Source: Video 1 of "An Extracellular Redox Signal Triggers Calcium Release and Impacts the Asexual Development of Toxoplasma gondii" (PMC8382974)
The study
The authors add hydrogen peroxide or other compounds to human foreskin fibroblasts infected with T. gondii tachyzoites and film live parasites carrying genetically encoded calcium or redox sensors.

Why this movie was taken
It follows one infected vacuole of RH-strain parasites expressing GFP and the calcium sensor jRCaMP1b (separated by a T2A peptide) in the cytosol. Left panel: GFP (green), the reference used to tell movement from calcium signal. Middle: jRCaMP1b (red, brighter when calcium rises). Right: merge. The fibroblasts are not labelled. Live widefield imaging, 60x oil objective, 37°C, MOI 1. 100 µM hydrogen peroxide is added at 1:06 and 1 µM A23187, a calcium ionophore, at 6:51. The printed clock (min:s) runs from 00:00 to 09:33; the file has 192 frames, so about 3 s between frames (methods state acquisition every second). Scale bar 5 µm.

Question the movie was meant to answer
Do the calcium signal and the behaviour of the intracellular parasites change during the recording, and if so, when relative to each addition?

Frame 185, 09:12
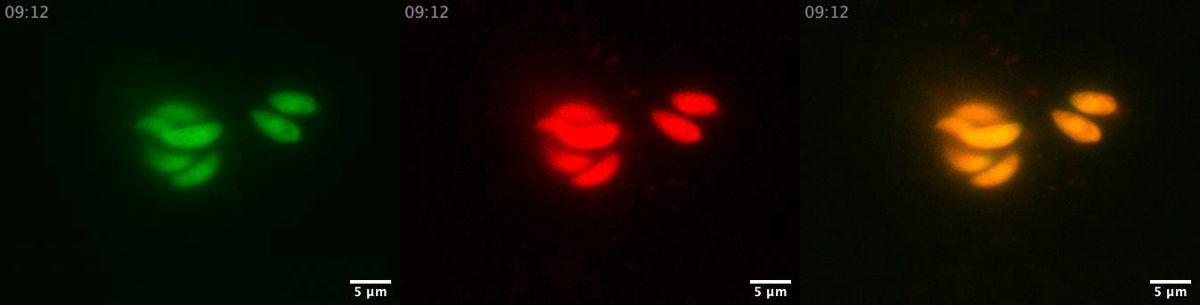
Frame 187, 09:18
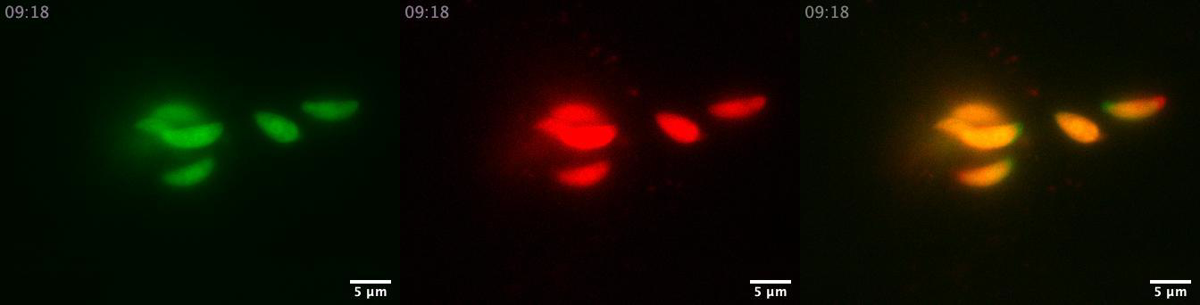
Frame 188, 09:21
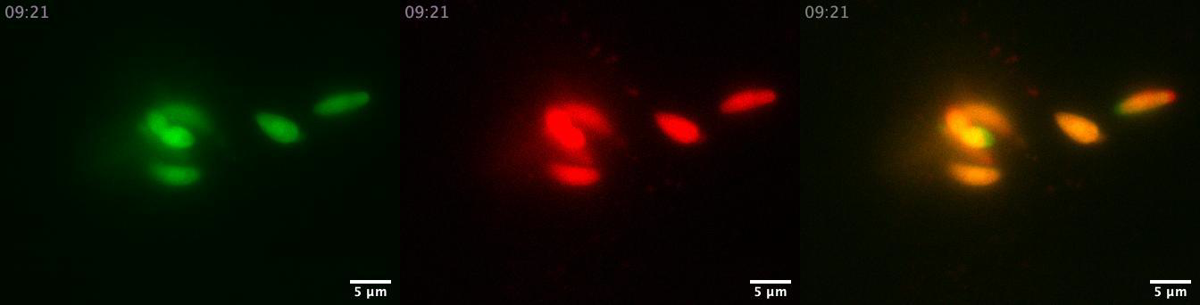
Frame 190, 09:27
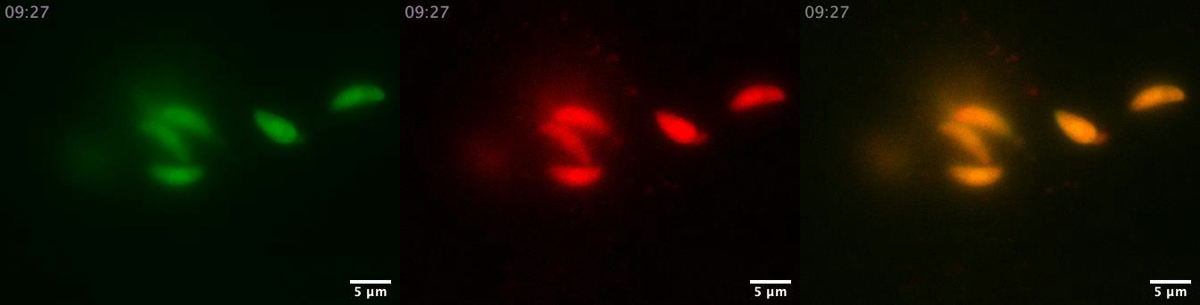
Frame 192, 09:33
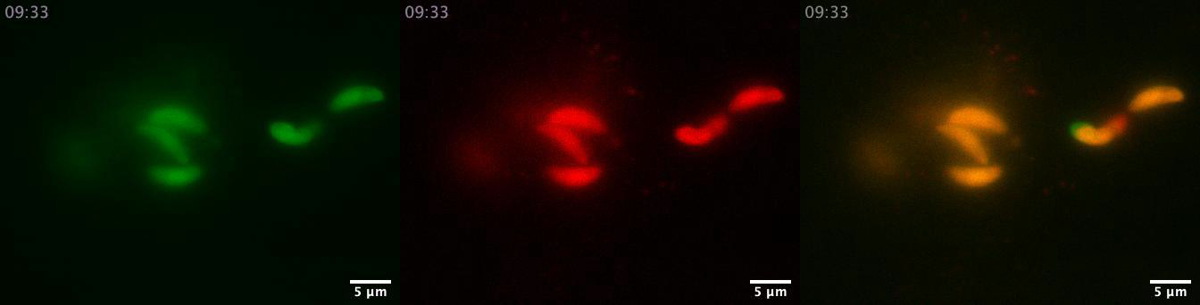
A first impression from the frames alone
A parasite body flows through a waist that stays nearly fixed in space, as if through a tight hole. Seen: a thin tip lengthens, a waist separates a slim front from a plump rear, and by 09:33 the front has widened while the rear has narrowed. The waist hardly moves as the body passes. Known: zoites can form a moving junction-like constriction when they enter cells or cross barriers. Inference: the parasite may be squeezing through a small opening in host membrane or cortex rather than leaving through a collapsed host. A bend or tilt through focus could contribute, because the final shape is S-like and only three frames show the passage.

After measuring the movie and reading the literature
Escaping Toxoplasma threads past a kink fixed in space
In one leaving Toxoplasma parasite measured over three frames, the body slid 2-3 µm forward past a kink or waist that itself stayed within less than a micrometre of one place; similar but less fully measured shapes appear in a neighbour and in another movie.

What cannot be decided comes first. No membrane, cortex or junction is labelled, imaging is widefield, and there is no motor or adhesin mutant, so the cause of the waist is untested.

What is seen is narrower but real. When Toxoplasma leaves its host, each crescent-shaped tachyzoite must pass vacuole and host membranes. In the reported parasite, over three frames, the notch in the outline moves 3 px or less in x and 0.4-0.8 µm in y, while the body centroid moves 2-3 µm. The share of fluorescence beyond a line at the notch rises from 4 to 17 to 49% in red and from 1 to 12 to 31% in green. Host granules hardly move, so stage drift is not the cause.

This full measurement holds for 1 of 4 events. The other three support it in part. The companion parasite first emerges as a growing bead whose rear edge is fixed in red (258-260 px), less so in green (255-261), then shows a notch in one frame. In Video 2, where hydrogen peroxide is the only listed addition, one leaver goes from round rear and thin front to broad front and thin rear, with a clear notch in one frame. Video 3 has similar shapes by eye.

Several measurements weaken the reading of a tight hole. The notch is mainly one-sided, the width profiles show no clear neck, the dip in signal is small, and total signal falls by 11-17% during passage. The moving control has indentations as shallow as noise. The notches of two parasites lie 3.9 µm apart, which speaks against one shared hole.

The nearest known work, PMC9839348, shows tachyzoites in 3D matrix passing through a stationary constriction that they make by attaching and pulling, about once per body length. It also says that in 2D the parasite slides over a fixed adhesion site. Either could give this picture without a hole. Squeezing through a small opening, or re-entering a neighbour through a moving junction (PMC6893294), also remain open. What is left as new is only the setting, exit from a fibroblast.

The source figures of this experiment, Figure 2 and Supplementary Figure 1, and the passages read treat egress as an endpoint and do not describe the shape of leaving parasites. I rate this a real observation, a probable new setting for a known behaviour, with the two-gate idea resting on a single parasite.

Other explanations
1. Bend, twist or tilt through focus, including sliding over a point adhesion (about 28%). For: one-sided notch, dim front, S shape, no clear neck; PMC9839348 states that in 2D the adhesion site is fixed relative to the substrate and the parasite slides over it and twists up. Against a simple rigid bend: the notch stays put while 2-3 µm of body passes. Sliding over a point adhesion is not excluded.
2. Re-invasion of a neighbouring cell through a moving junction (about 10%). For: the companion halts after passage (356-357 px in green, frames 189-192). Against: passage in about two frames; close to the old vacuole. No junction marker; not testable here.
3. Stage drift or spliced frames (under 2%): granules fixed, frame differences continuous, both channels agree. A small red-green time offset is real.
4. Overlap of two parasites: unlikely for C (front continuous with rear and grows at its expense); possible contributor for bead event A, which touches its neighbour and may be rising into focus.

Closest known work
Nearest: PMC9839348 (opened). Tachyzoites in Matrigel or fibrin form an apical constriction that stays stationary relative to the matrix while the body passes, at least one per body length (99 of 99 parasites), mid-body width 2.6 to 1.4 µm, not seen without MIC2. Same: stationary waist, body passing through. Differs: extracellular parasites in matrix, waist resolved and forces mapped. Left as new: only the setting, during exit from a fibroblast, with one event measured over three frames.
PMC6893294 (opened): body and nucleus constrict at the ring junction during invasion; opposite direction, labelled junction.
PMC6294395 (opened): TgPLP1 acts on vacuole and host membranes at exit; no body constriction in the passages returned.
PMC4711953, PMC6372287, PMC11934331 (opened): motor and actin needs of exit; no exit-site constriction in the passages returned.
Eight searches gave no openly licensed paper whose opening describes it; subscription literature was not searchable.

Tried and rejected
Perpendicular-width profiles: the cubic midline follows the kink poorly, and they gave no clear neck; reported as unfavourable. Phase-correlation drift gave spurious shifts of 28-38 px once parasites entered the window; replaced by granule tracking. Convexity defects in frames 184-185 mark the cropped contact with the neighbour; discarded. The companion's fall in green minor axis (2.8-3.0 to 2.1-2.4 µm) and signal after passage is not used as evidence, because neighbour contact and focus could cause it. Video 3 measurement abandoned (crowding, resolution).

